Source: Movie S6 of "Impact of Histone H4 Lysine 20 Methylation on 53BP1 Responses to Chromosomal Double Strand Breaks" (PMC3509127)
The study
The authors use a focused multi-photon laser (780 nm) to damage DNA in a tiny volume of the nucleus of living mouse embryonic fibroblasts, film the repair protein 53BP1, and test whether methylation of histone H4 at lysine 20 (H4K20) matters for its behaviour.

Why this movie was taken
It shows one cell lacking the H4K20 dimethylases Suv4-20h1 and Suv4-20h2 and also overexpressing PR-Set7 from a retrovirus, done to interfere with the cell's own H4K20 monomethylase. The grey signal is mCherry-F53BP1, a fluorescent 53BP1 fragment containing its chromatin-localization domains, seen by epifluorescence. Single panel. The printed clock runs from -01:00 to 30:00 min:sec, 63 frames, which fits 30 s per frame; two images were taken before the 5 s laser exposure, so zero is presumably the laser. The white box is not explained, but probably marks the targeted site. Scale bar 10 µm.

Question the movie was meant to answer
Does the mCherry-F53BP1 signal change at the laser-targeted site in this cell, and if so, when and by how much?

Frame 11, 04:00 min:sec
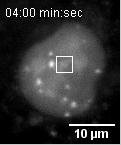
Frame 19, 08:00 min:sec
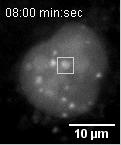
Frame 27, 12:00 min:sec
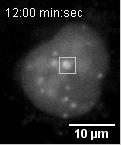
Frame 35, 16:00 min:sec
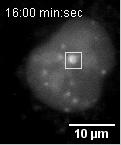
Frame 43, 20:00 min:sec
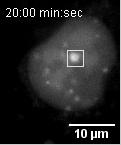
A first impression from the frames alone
Slow, sustained F53BP1 recruitment despite loss of Suv4-20h1/h2 and PR-Set7 perturbation. Seen: the target holds only diffuse signal before the laser. A faint rise appears near 04:00, is clear by 08:00, becomes the strongest accumulation in the nucleus by 12:00, and nearly levels off only after about 24:00. By the earlier notes, it takes about 20 minutes to reach a level that the paper's wild-type and Suv4-20h-null cells pass within about 4 minutes. Established: 53BP1 retention uses both methylated H4K20 and RNF168-dependent H2A ubiquitin. Inference: the final capacity seems less affected than the loading rate. This could mean few high-affinity sites, slow ubiquitin build-up, or newly exposed residual H4K20 methylation. A slow responder alongside a non-responder of the same genotype also suggests graded PR-Set7 perturbation between cells. A lower laser dose could also explain it.

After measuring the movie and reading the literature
Slow 53BP1 build-up already reported in paper
In one mouse cell with disturbed histone H4K20 methylation, a piece of the repair protein 53BP1 gathers slowly and weakly at a laser-damaged spot and is still increasing, relative to the rest of the nucleus, half an hour later, which is the delayed and diminished response the authors already describe and plot.

53BP1 binds chromatin near broken DNA through methylated H4K20 and ubiquitinated H2A (established). This cell lacks the H4K20 dimethylases and comes from a culture overexpressing PR-Set7, which depletes monomethylation (Fig 2). Does the 53BP1 fragment still gather at the laser spot, and how quickly?

Said first: what caused the slowness in this cell cannot be tested here. No methylation, damage or ubiquitin was measured in it, and its laser hole is the shallowest of the six films (0.83 against 0.66-0.76), so lower effective local damage stays open.

What is seen in this one cell is a slow rise. The box-to-surround ratio is 1.0 before the laser, detectable from 3 min, 1.18 at 8 min, 1.57 at 20 min and 1.85 at 30 min. Seven of seven pseudo-boxes changed by at most 0.16, the site by 0.67. The level reached at 20 min is passed in 2.5-4 min in three of three fast films, two siLuc wild-type and one Suv4-20h-null. Clipping in those films biases their half-times early, but a rim of the box keeps the order (4.5-8.5 against 16 min).

The levelling off is not confirmed. The ring dims by 38%, so raw brightness looks flat; the normalised gain is the same before and after 24 min. Late creep also occurs in S4 and S9, at a smaller relative rate. Without a plateau, 'capacity spared, rate slowed' cannot be read here, and the paper-style intensity ratio is 0.39 against 1.19-1.42.

The likeliest explanation, by inference and mainly from the paper's population data, is variable loss of methylated H4K20. The one filmed non-responder was hit, since its laser hole refills, yet nothing gathers. MDC1 is not detectably changed. The siRNF8 cell is weaker but faster to half its own level, one cell each. Ion work found 53BP1 timing independent of dose; near-infrared laser work found power-dependent delay.

The source paper reports the essentials: the legend says 'delayed and diminished', the text gives 9/20 non-responders and slower, weaker responders, Fig 5E-H plots them, and the authors state the caveat. Fig S5 shows ordinary lags in the same null background without PR-Set7.

Only the unplotted 15-30 min course remains. My earlier view that the longer window shifts the fitted lag mainly in this cell did not survive: siRNF8 and two controls shift too. The finding is ordinary and already published.

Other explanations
1. Lower or poorly focused local dose, or site out of focus (about 25%). For: S6 has the shallowest hole of 6 of 6 films (centre/far 0.83 against 0.66-0.76); fewer cells respond at low power (Table S1: 0/5 at 10 mW, 4/5 at 15 mW). Against: 25 mW used throughout; with ions, 53BP1 recruitment time did not depend on dose from 3.4 to 13.7 Gy. Also unhelpful to both sides: the whole S6 nucleus lost about 26% at the laser, the most of the five boxed films, and in PtK2 cells high near-infrared power gave weak, delayed 53BP1. Not excluded.
2. Slow ubiquitin build-up (about 5%). Against: the siRNF8 cell S3 ends lower (1.32) but has a faster half-time; one cell each. For: siRNF8 also lengthens lag in the population (Fig 4F).
3. Competition from pre-existing foci (about 5%). Of nine foci, some fade relative to surroundings (A 0.89 to 0.24; D 0.63 to 0.29), others hold (C 1.03 to 0.87; F 0.43 to 0.49) between 0 and 30 min. Bleaching and focus drift not separated. The final site excess is 1.7% of the 0.5 min nuclear total, so it cannot account for the 46% fall in total.
4. Imaging or normalisation artefact (about 5%). Dimming inflates the late rise of the ratio, but raw excess also rises.

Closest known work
Nearest: PMC3509127 (source, opened): the same cell and the same result, with population statistics; nothing essential is left as new. Left over: only the unplotted course from 15 to 30 min in this one cell.
PMC8897848 (opened in passages): review saying depletion or inactivation of SETD8 (PR-Set7) disrupts 53BP1 recruitment at breaks; same direction, different perturbation.
PMC3408406 (opened in passages): 53BP1 loading time independent of ion dose; bears on the dose rival, different damage source.
PMC4756852 (opened in passages): near-infrared femtosecond laser, 53BP1 weak or delayed at unsuitable powers; bears on the dose rival, different cells.
PMC9406528 (search result only): USP29, SETD8, H4K20me1 and 53BP1 foci; related, not opened.

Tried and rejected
- Levelling off at 24 min: rejected for the normalised signal.
- Final capacity largely spared: not supported in this cell.
- S5 missed by the laser: rejected by its bleach hole.
- Drift or texture making the rise: rejected by pseudo-boxes.
- Competition from pre-existing foci: no consistent fall.
- My earlier claim that the fitted-lag shift is small in controls: withdrawn. It held for whole-box fits in clipped S2, S4, S9 (0.1-0.4 min), but unclipped S3 shifts by 1.5 min and the box rim shifts by 1.2 (S2), 0.8 (S4), 2.6 (S3) and 0.1 min (S9).
- Dimming correction: the S6 lag at 15 and 30 min is 6.1 and 9.2 (none), 7.4 and 14.0 (ring), 7.4 and 13.4 min (nucleus).
- Gompertz fits with a free baseline were poorly constrained in S6.
- The fitted S6 b (0.18-0.22/min over 15 min) lies below the slopes I read from Fig 5G (about 0.28-0.5); region, background and clipping differ from the authors', so it was not pressed.

